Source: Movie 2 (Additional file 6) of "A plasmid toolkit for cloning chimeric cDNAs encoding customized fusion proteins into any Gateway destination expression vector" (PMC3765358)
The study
The authors build a set of plasmids for joining a protein of interest to exchangeable modules, such as fluorescent proteins or epitope tags, at either end. They test it by expressing several fusion proteins in transiently transfected cultured mammalian cells.

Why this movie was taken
It is the control recording for a test of one fusion, the receptor PAR-2 (proteinase-activated receptor 2) with the far-red fluorescent protein mKate2 at its C-terminus and a V5-6xHis tag at its N-terminus. One transfected Raw264.7 mouse monocyte was filmed live on a confocal microscope (63X objective), with no drug added; the same cell was later given a PAR-2 agonist in a separate movie. Single panel; red shows the PAR-2:mKate2 fusion, and there is no other marker. One image every 20 s, 35 frames; the printed clock runs from 0 to 11 min. No scale bar is given.

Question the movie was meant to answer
Where in the cell is the PAR-2:mKate2 signal without agonist, and does its distribution change over the recording?

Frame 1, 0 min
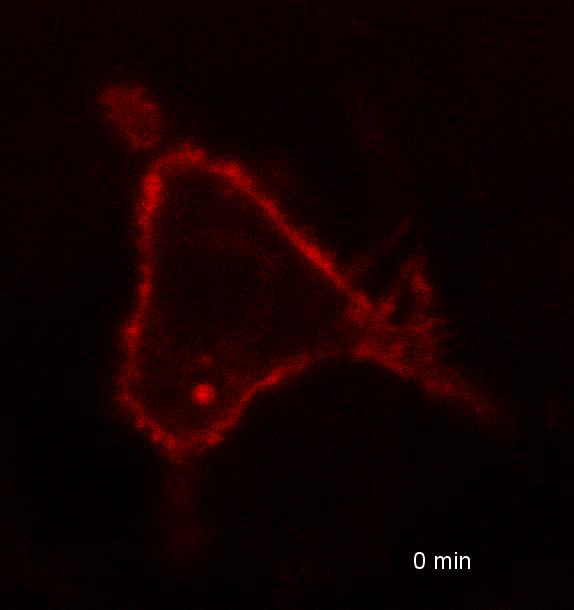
This macrophage-like cell carries most of its PAR-2 at the plasma membrane, where a receptor that senses extracellular proteases needs to be. PAR-2 is a seven-pass G-protein-coupled receptor. From other work, proteases such as trypsin cut its extracellular N-terminus and expose a tethered ligand, and activated receptors signal through G proteins, recruit β-arrestins, and are largely internalized and sent to lysosomes. Because mKate2 sits on the cytoplasmic C-terminus, it should follow the receptor body even after such cleavage. With no agonist added, this recording tests whether the resting distribution is stable, or whether constitutive traffic and cell movement alone change it.

At the start, the fusion traces a nearly continuous cell border around a dim interior, so much of it has evidently passed through the secretory pathway to the surface. The brighter patches along the border are probably membrane folds or microvilli stacked in the optical section, though receptor clustering is possible. Receptor also extends into thin, branched protrusions at one pole and into fainter processes elsewhere, as expected for an adherent, ruffling cell. Inside, one bright round body and a fainter neighbour hold fusion protein. They are probably endosomal or lysosomal, but could be overexpression-related deposits; without a compartment marker, this frame cannot decide.

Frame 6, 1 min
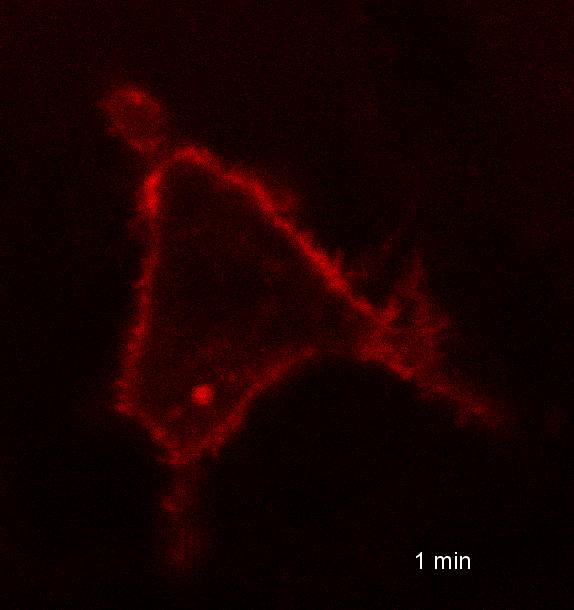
The resting cell keeps PAR-2 at its surface while the membrane carrying it is remodelled. Over about 100 s the border stays continuous and the interior dim, with no clear build-up of internal puncta, so any constitutive endocytosis is probably balanced by recycling and delivery, or is too slow to show.

The membrane itself is active. Short receptor-bearing spikes and a small fold emerge along the flank leading to the branched pole, and the branched protrusions there rearrange within tens of seconds. That pace fits actin-driven ruffles and filopodia, with PAR-2 probably carried along passively. The lobe at the opposite end now shows a brighter rim around a dimmer centre, as expected of a membrane-bounded extension, and the process below the cell is better defined; a slight focus shift could explain both.

The large internal body barely moves, while the fainter spots around it come and go. It behaves as a stable store rather than a fresh endocytic carrier, though its identity remains open.

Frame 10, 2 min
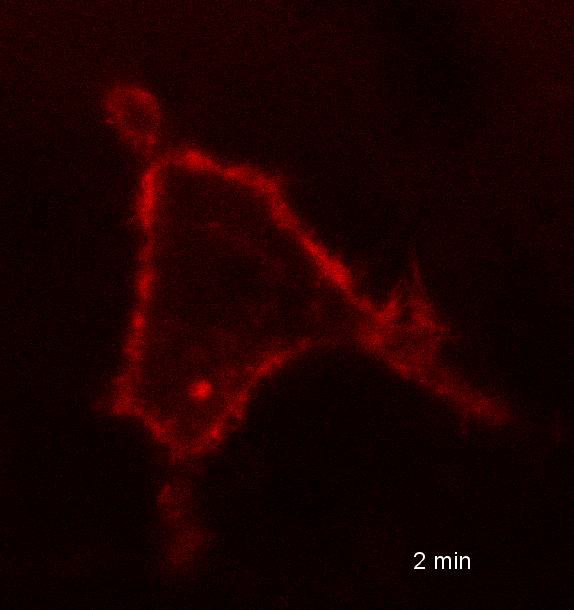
The macrophage keeps reshaping its cortex without moving PAR-2 off the surface. Over about 80 s, the small receptor-bearing fold on the long flank breaks into short projections and then merges with the border. By now the cell edge there has a blunt shoulder, and the spikes farther along have shortened. This is probably an actin-driven ruffle collapsing back onto the cell. Macrophage ruffles can close into macropinosomes, but no receptor-lined vesicle appears beneath this one, so nothing here shows uptake.

Elsewhere, the corner near the large internal body pushes out a small, fuzzy protrusion, and the concave edge beside it becomes rougher. The lobe at the far end now shows a clear rim around a dim centre, which supports its reading as a membrane-bounded extension.

The large body stays in place while its fainter neighbour fades and another weak spot appears only briefly, consistent with small vesicles crossing the optical section. Net internalization is still not evident.

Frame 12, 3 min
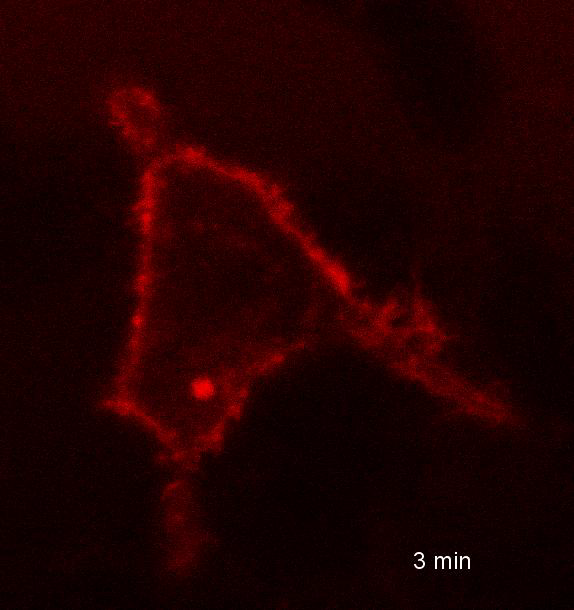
The macrophage continues to remodel its surface over about 40 s, and PAR-2 still outlines the border with no new set of internal puncta. The blunt shoulder on the long flank briefly raises a short spike, then flattens into a slope fringed with small projections, so that stretch of cortex is still active after the earlier fold collapsed. At the branched pole, the tallest spike fades and the neighbouring folds meet around small dark gaps. These are probably ruffles touching or overlapping in section; they could be early macropinocytic cups, but none has been seen to seal or move inward. The corner near the large internal body draws its fuzzy protrusion into a narrower point.

The large body stays in place but looks bigger and brighter. Receptor delivery or fusion with a neighbour is possible, yet no vesicle is seen joining it, and the background also rises, so a focus shift toward its centre may explain the gain.

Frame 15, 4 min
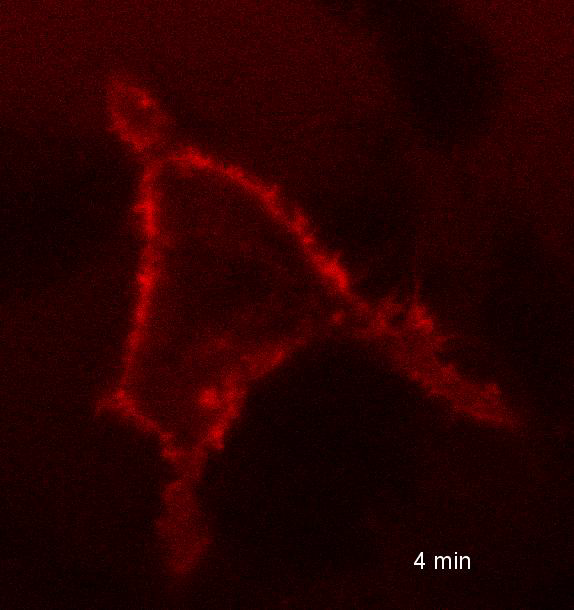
The macrophage still holds PAR-2 mainly along its border, but its large internal body dims abruptly. The body stays bright for about 40 s, then within one 20 s step loses nearly half its contrast and becomes a weaker patch close to the same place. Fission or discharge of its contents is possible, but no burst of daughter vesicles appears. Over the same minute the background climbs steadily and the process below joins the cell body more and more clearly, so the optical section is probably sinking toward the spread base and leaving the body partly out of focus. That also favours focus over receptor delivery for the body's earlier gain.

On the long flank, the former shoulder first opens into a receptor-lined loop around a small dark hollow. The loop stays attached to the border for at least 20 s, then is gone as the edge smooths into a convex curve with short projections. It could be a folded ruffle or an open macropinocytic cup, but no separate vesicle is left beneath it, so uptake is not shown. A small receptor-bearing spot becomes clearer at the neck of the branched pole; it could be an endosome or a membrane fold, and one spot is not evidence of net internalization.

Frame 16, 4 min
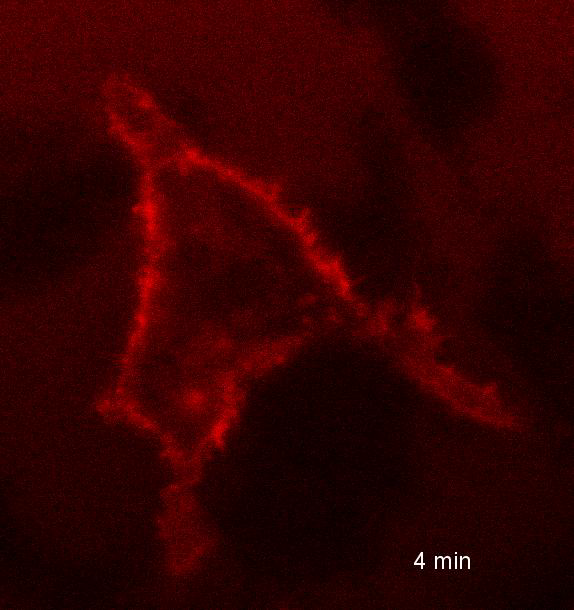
The macrophage keeps PAR-2 mainly on its border while its cortex turns over quickly. Within 20 s, the convex long flank straightens and its fringe resolves into a few discrete, receptor-bearing spikes, including a thin new one near the branched pole. This fits local actin protrusion on a flattening edge. The tall spike at the branched pole shortens.

Other changes probably reflect a lower optical section. The background is now at its highest so far, the large internal body is at its dimmest, and the far lobe and the process below both join the cell body broadly. The broader junction at the lobe may therefore be attached membrane near the base coming into view, rather than membrane newly spreading into the notch.

At the neck of the branched pole, the earlier receptor spot weakens but stays close to its place, while two other spots stand out deeper in the cytoplasm. They could be small endosomes entering the section or vesicles that have moved or split off; 20 s sampling cannot tell. The blurred body also lies slightly farther from the concave border, so it may jiggle as well as defocus. Sustained internalization is still not evident.

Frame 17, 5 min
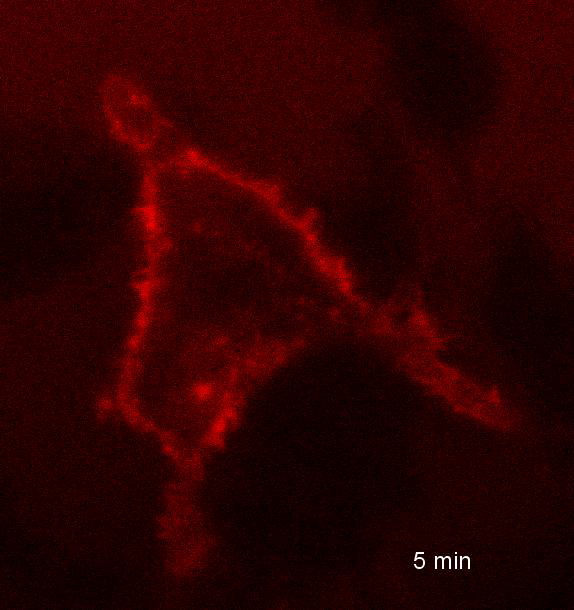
The macrophage keeps PAR-2 on its border, and its large internal body is compact again, close to where the blurred patch lay. It recovers only part of its earlier contrast, about 60%, while the background has begun to fall. A compartment that had emptied would be unlikely to refill within 20 s, so the dimming was more likely the body drifting out of the optical section, by focus or by its own small vertical movement. It is probably a persistent endosomal or lysosomal store, or an overexpression deposit, that jiggles locally.

Several faint receptor spots now stand out in the cytoplasm, more than in any earlier frame. They may be small transport vesicles or endosomes lying at this lower level of the cell, so the section could reveal them without any new uptake, and the border has not visibly lost receptor.

The cortex stays active: the thin spike near the branched pole is gone, projections on the long flank become blunter, and short spikes show on the opposite flank. The far lobe's broad junction thins again as the background drops, as expected if the section had exposed it.

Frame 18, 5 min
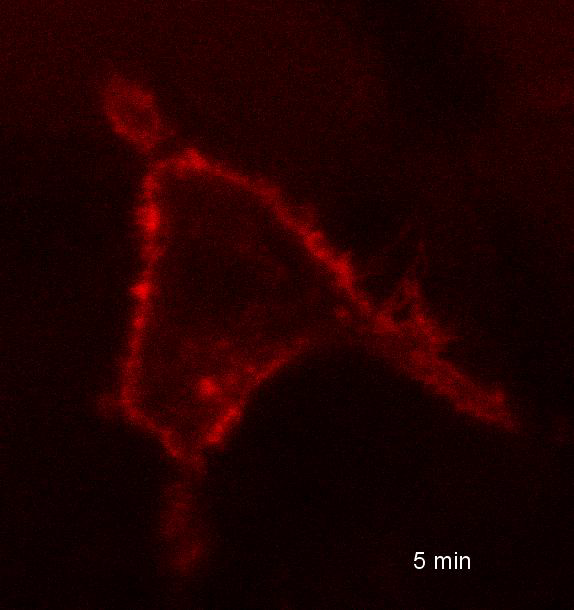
The macrophage still holds PAR-2 along its border, and the inner cytoplasm stays dim. The concave edge narrows from a broad, fuzzy band to a thinner line, while the process below fades and the far lobe separates more clearly from the body. These joint changes, with a much darker background, suggest that the section has moved back up from the spread base, so the sharper border need not mean receptor delivery.

At the branched pole, hair-thin receptor-bearing filaments stand out again. One rises from the long flank along nearly the same path as a filament seen in the first minute, which faded by about 2 min as the background rose. It has therefore probably been there throughout, above the lowered section, rather than growing anew. It is a filopodium or retraction fibre. On the long flank, a blunt projection softens into a faint veil beside a small curl around a dim centre. This could be a folding ruffle or an early macropinocytic cup, but it remains part of the border.

The large internal body keeps its contrast through this shift, moving only slightly, and a compact spot persists at the neck of the branched pole. This spot is more likely a real vesicle than noise, but it does not show net internalization.

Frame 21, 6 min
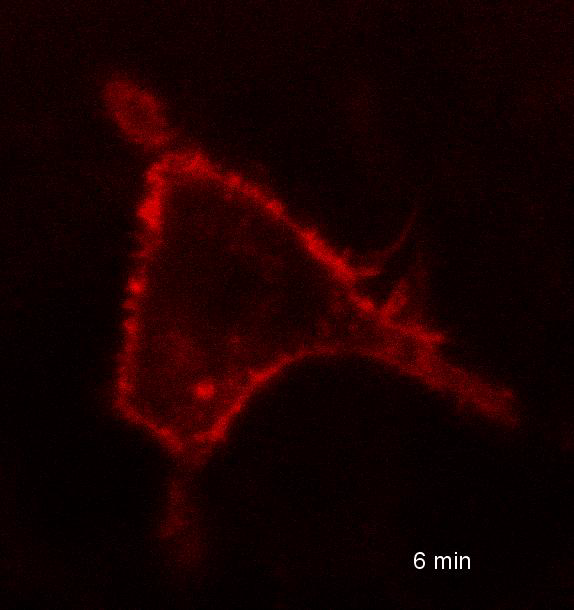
The macrophage still holds PAR-2 on its border, and small receptor-bearing carriers move or come into view at the neck of the branched pole. The spot there holds its place for at least 20 s. In the next 20 s step, a brighter, slightly elongated spot appears deeper in the cytoplasm while a weaker spot remains at the original site, and then only weak specks are left. The deeper spot may be a second vesicle entering the section, or a carrier that split from the first and was moved inward by motors; the spot left behind argues against one vesicle simply travelling inward.

On the long flank, the small curl flattens into the border and leaves no vesicle beneath it, so a folding ruffle is now likelier than a macropinocytic cup. At the branched pole, filaments that had met near a common tip reduce to one curved filament rooted on the flank, probably a bending filopodium or the edge of a collapsing veil.

The large internal body dims and then recovers in place as the concave edge sharpens, again favouring focus. There is still no net internalization.

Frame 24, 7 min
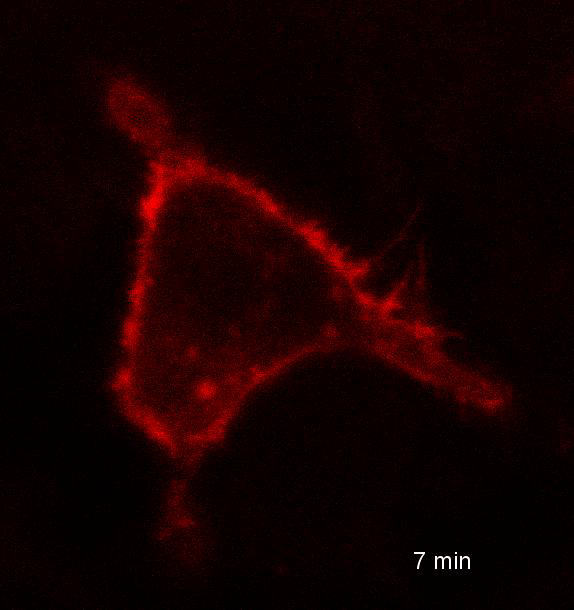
The macrophage keeps PAR-2 on its border, while a few receptor-bearing compartments become easier to follow inside it. Above the large internal body, a diffuse patch gives way over about 60 s to a compact spot, and another spot near the concave edge, at the neck of the branched pole, holds its place for at least 20 s. They are probably endosomes or transport vesicles. Neither is seen leaving the membrane, and the process below also sharpens, so better focus may account for part of their appearance. The border has not visibly thinned, so this is not evidence of net internalization.

At the branched pole, the curved filament straightens with its tip almost fixed, and a second thin filament stands beside it. This favours filopodia or retraction fibres, perhaps anchored at the tip and pulled taut, over the earlier idea of a collapsing veil. The long flank roughens into short spikes, while the beaded opposite flank becomes more even, showing that cortical remodelling remains local. The large body barely moves.

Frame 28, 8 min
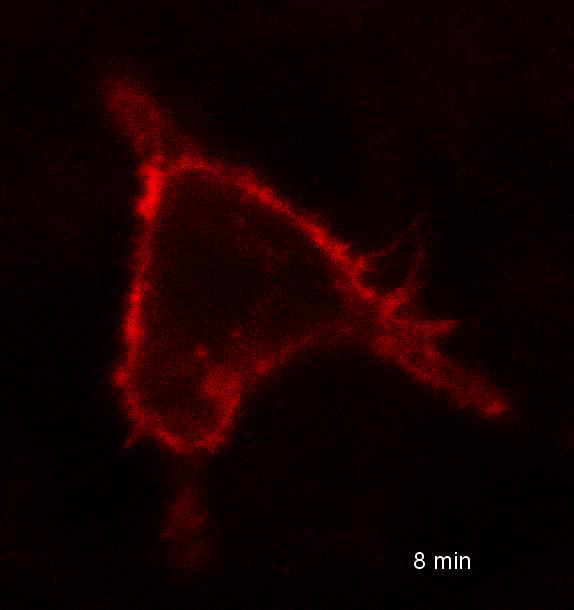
The macrophage keeps PAR-2 along its border, but receptor-bearing membrane gathers between the large internal body and the concave edge. Over the last 40 to 60 s, a faint haze there grows into a broad patch continuous with the border, and the body is no longer distinct within it. The adjoining corner rounds into a blunt bulge as this happens, so the patch is probably a ruffle or sloping membrane fold overlapping the body. Endosomes clustering or fusing could look similar, but no carriers are seen converging. A focus shift may contribute, since the rest of the concave edge blurs.

The spot above the body persists and sharpens, supporting a real vesicle, while spots near the neck fade from the section. At the branched pole, a thin spike thickens into a wedge, probably by actin-driven protrusion. The neighbouring filaments bend until their tips nearly meet, so the "pulled taut" state did not last. Border-wide receptor loss is still not evident.

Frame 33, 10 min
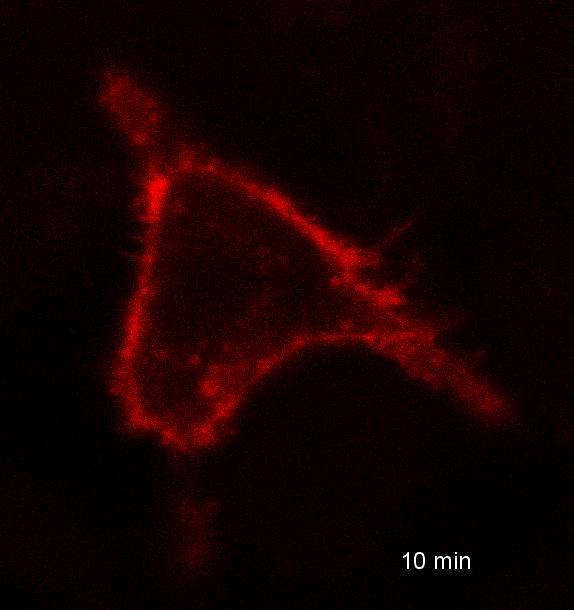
The macrophage keeps PAR-2 on its border, and the large internal body re-emerges as a separate compartment. The broad patch that hid it first turns diffuse. Within about 40 s a compact, round body then stands clear of the border, while the neighbouring bulge flattens into a smooth slope. This supports a membrane fold overlapping the body rather than endosomes fusing with it. The process below fades and part of the concave edge sharpens to a thin line, so a shift away from the spread base probably helped.

The spot above the body persists for most of the interval, with a weaker companion for part of it, as expected of real vesicles, probably endosomes. Several faint spots become visible together as the section changes, so they need not be newly internalized receptor.

At the branched pole, the wedge shrinks away and the paired filaments reduce to one short, straight one, through retraction or loss from the section. Fine spikes appear on the opposite flank, so cortical activity continues without visible border-wide receptor loss.

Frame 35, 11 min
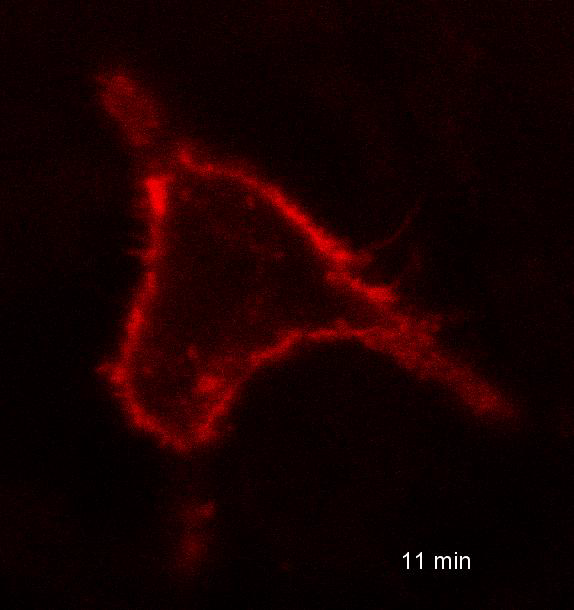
The macrophage ends the recording with PAR-2 still concentrated along its border and only a small internal pool. Over the last 40 s, the concave edge becomes a continuous bright line and draws inward slightly, so this side of the cell retreats while keeping its receptor. The large internal body dims and then returns as a flattened patch in almost the same place, probably by tilting, deforming or shifting through the section. The spot above it persists, and a few faint spots appear beneath the long flank. They may be endosomes in slow constitutive traffic, but none is seen leaving the membrane.

The cortex stays active: a small tuft pushes out from the opposite flank, and the filament at the branched pole becomes longer and bowed. It has either re-extended or swung back into the section, so its earlier shortening was not lasting retraction.

Over 11 min without agonist, the cell changes shape and small vesicles come and go, yet the border stays about four times as bright as the interior at both the start and the end. This gives a baseline for the agonist movie, though one section of one cell cannot exclude balanced endocytosis and recycling, and mKate2 cannot distinguish intact from cleaved receptor.

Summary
PAR-2 is a G-protein-coupled receptor that senses extracellular proteases, so it must sit at the cell surface. mKate2 on its cytoplasmic tail reports where the receptor body goes. At 0 min the macrophage carries most of the fusion along a nearly continuous border, with a dim interior and one bright internal body. From 1 to 4 min the cortex remodels within tens of seconds: a fold on the long flank rises, breaks up, briefly forms a loop and flattens, probably through actin turnover. Between about 4 and 5 min the large body dims and partly recovers, the process below joins the cell and the background peaks, as expected of a section sinking toward the spread base. A thin filament at the branched pole, seen at first, is lost in this low section and is back from 5 min. Small spots, probably endosomes, become traceable. At 8 min a membrane fold seems to hide the large body, which re-emerges by 10 min. By 11 min the concave edge has moved inward and the long flank outward near the branched pole, and PAR-2 still outlines the cell.

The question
Without agonist, PAR-2:mKate2 lies mainly at the cell border and in surface protrusions, with a small internal pool: one large body and a few faint spots. The movie answers the location question clearly for this cell. It answers the stability question partly. The border is about 4.2 times as bright as the interior at 0 min and 4.1 times at 11 min, when the background is similarly low, so there is no net internalization. The ratio falls between, most around 4–5 min when the background peaks, so those frames are not a fair comparison. Visible internal spots do rise, from about 3–5 in the first 80 s to about 8–15 in the last 3 min. They may reflect slow constitutive traffic or a slightly different section.

The agonist movie of the same cell shows what a response looks like: the same count stays at 6–12 through 14 min, overlapping this control, and reaches 22–39 from 19 min on, with receptor also piling up near the far lobe. This control ends before the stage when puncta become abundant, so it cannot rule out slow drug-independent change by then. Balanced endocytosis and recycling would be invisible, no membrane marker confirms surface insertion, and one cell cannot establish generality.

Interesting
1. The large receptor-bearing body persists near one place, round at 0–3 min and irregular at 11 min. A body in the same region is compact and as bright as at first at 12–26 min of the agonist movie, so it is probably the same one and the late irregularity and dimming were a passing change in section or tilt. Its identity is open: lysosome, macropinosome or overexpression deposit. LAMP1 or dextran labelling with z-stacks, plus photobleaching to measure receptor exchange, would test this.

2. The concave edge stays smoothly curved but retreats into the cell by up to about 8% of the body's length over 11 min, while the long flank opposite advances near the branched pole. At 3 and 5 min the area it faces is darker than much of the raised background, so an unlabelled neighbour might occupy it and push or restrain this side. I am unsure; the cell could equally be shifting by itself. Transmitted light or a dye for all cells would show a neighbour; an actin reporter would show whether retraction or protrusion leads.

3. A thin filament on the long flank near the branched pole follows nearly the same path and reaches nearly the same point at 0–1, 7 and 11 min, sometimes straight and sometimes bowed. It is invisible only while the background is raised, so it is probably one lasting filament above the lowered section: a substrate-anchored or neighbour-anchored filopodium or retraction fibre. Actin and adhesion markers with faster z-stacks would test anchoring.

